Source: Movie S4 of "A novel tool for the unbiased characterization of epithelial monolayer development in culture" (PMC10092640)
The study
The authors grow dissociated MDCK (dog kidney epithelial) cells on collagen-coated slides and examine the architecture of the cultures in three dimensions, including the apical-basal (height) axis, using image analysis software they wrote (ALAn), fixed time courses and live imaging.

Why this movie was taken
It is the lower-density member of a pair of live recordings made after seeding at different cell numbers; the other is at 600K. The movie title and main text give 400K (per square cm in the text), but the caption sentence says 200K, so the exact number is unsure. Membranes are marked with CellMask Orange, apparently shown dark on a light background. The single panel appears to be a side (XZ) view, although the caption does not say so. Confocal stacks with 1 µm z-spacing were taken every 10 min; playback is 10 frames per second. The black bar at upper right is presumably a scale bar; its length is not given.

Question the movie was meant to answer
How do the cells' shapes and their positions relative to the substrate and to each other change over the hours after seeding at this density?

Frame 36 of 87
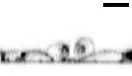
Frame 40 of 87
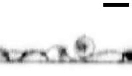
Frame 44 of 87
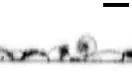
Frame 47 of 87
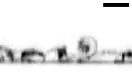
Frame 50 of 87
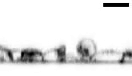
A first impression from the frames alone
Both perched spheres reach the collagen just after the cell sliding under them pulls back. Seen: the left dome slopes under the first sphere until about frame 35, then its edge steepens and withdraws in frames 36-37, and the sphere's clear body comes to lie on the substrate beside it. The right dome's sloping edge lies under the second sphere through frame 42, no longer reaches as far by frames 47-51, and the sphere then settles and gains a flank on the collagen by frame 56. The notes treat the two cases separately, but the order is the same in both. The right dome gives up base width without becoming taller in this section. Known: spreading epithelial cells compete for matrix, and cells denied matrix for long can die by anoikis. Inference: late insertion may be a negotiated handover, in which an anchored cell yields substrate to an unspread neighbour, perhaps through contact inhibition of its protrusion. It would resemble radial intercalation more than simple settling. Two cases in one section cannot show cause; a sphere pushing in could itself cause the withdrawal.

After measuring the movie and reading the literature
Late-landing cells settle as neighbours' thin edges recede
Two of two round kidney cells perched on the thin edges of spread neighbours settle onto the collagen as those edges recede, with the edge clearly moving first in only one of the two, so who gives way to whom is untested.

The tests that a handover between cells would need could not be run: only one section of each stack is available, with two settling cells and no perturbation. The claim kept is therefore narrow. In 2 of 2 cells a round, perched MDCK cell settles as the thin margin of a spread neighbour recedes; in 1 of 2 the margin clearly moves first.

The shapes are real. The left neighbour's sloping margin lies under the first sphere until about frame 35 and is a steep wall by 36-38. The right neighbour's margin recedes from under the second sphere over roughly frames 40-56. Frames are not repeated and the substrate is steady.

On the right, the margin is half-way at 47.1, while the sphere's top falls at about 52 and its lower membrane at 51.5. This favours the first reader. But the lowest ridge may be the sphere's own foot, which appears as a dark stalk by frame 43, and the sphere moves towards the neighbour in frames 42-45. On the left, the margin is half-way at 35.7 and the sphere's top at 36.2-37.1 in stable fits, too close to order at one frame per 10 minutes. I first read the left case as the sphere sinking before the withdrawal; that used the boundary shared with the margin and failed a robustness test, so I withdraw it. The underside beyond the margin does lie close to the substrate before the withdrawal, though blur prevents proof of contact.

The leading explanation is still ordinary late settling with a shared boundary that moves, at about 50%. A neighbour yielding first is about 25%, and motion through the plane, seen elsewhere in this movie, is a serious rival. Unchanged height of the right dome is weak evidence, since only a thin wedge is lost. What pushes, pulls or signals is untested.

Neither of two other movies gives a clear repeat: in the 600K movie a neighbouring dome rounds and apparently divides, and the clump movie cannot be tracked at the bottom.

The paper shows the main event: in supplemental Figure S8C a protruding cell's narrow basal stalk widens as it settles, and the text calls such cells already attached. Neighbour timing was not found there. Cell entry with neighbour retraction is known for tumour cells on mesothelium, and insertion from above for melanoma cells in endothelium. What is left as new is one clear and one unresolved timing, a modest lead for full-volume tracking.

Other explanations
1) Neighbour yields first, then the sphere inserts (handover, contact inhibition): about 25%. For: right toe leads by 4-5 frames, left compatible. Against: left lead unresolved; right ridge may be the sphere's foot; 0 of 2 other movies repeat it; no perturbation or signalling marker.
2) Out-of-plane motion, the fixed plane crossing different parts of toe and sphere: about 18%. For: a dome leaves and another sphere enters this plane, frames 5-9. Against: gradual changes over many frames, both cells end in the layer (kymograph).
3) Neighbour's own event or pull from its far side: about 7%. For: apparent mitotic rounding in S5; the left dome's far side darkens around frames 36-40. Against: the right dome's far wall stays at x 122-124 in frames 36-60.
Blur and the 1 um z-step limit contact timing in every reading.

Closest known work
Nearest opened: PMC10092640 (source): same cells and same settling shape; left as new is only the neighbour toe's timing, clear in 1 of 2 cells.
PMC8337086 (opened as passages): ovarian cancer cells invade mesothelium with mesothelial retraction; same pairing of entry and retraction, but tumour cells on another cell type.
PMC4266671 (opened as passages): uveal melanoma cells insert at endothelial junctions and flatten; same entry from above, different cells, confluent layer.
PMC12110144 (summary only): endometriosis spheroids push mesothelial cells away.
PMC9616887 (summary only): multiciliated cells pull on vertices while integrating.
PMC6589087 (summary only): epithelial cells repel fibrosarcoma cells through contact inhibition.
Reintegration after division: known here only as cited by the source.

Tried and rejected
First-peak toe tracking jumped to debris, replaced by a continuity-constrained ridge track; its left part before frame 35 is a weak ridge and may be a lamella. My first claim of reversed order on the left was rejected after a robustness test of columns, thresholds and edge definitions. Several lower-membrane fits failed because dark internal material or the interior minimum was picked; edge tracking of sphere 2 after frame 52 is unreliable. Bootstrap intervals ignore frame-to-frame correlation and out-of-plane error. Tests the handover needs but that could not be run: basal footprints in the full stacks, rate of toe retreat without insertion over many cells, and edge perturbation.

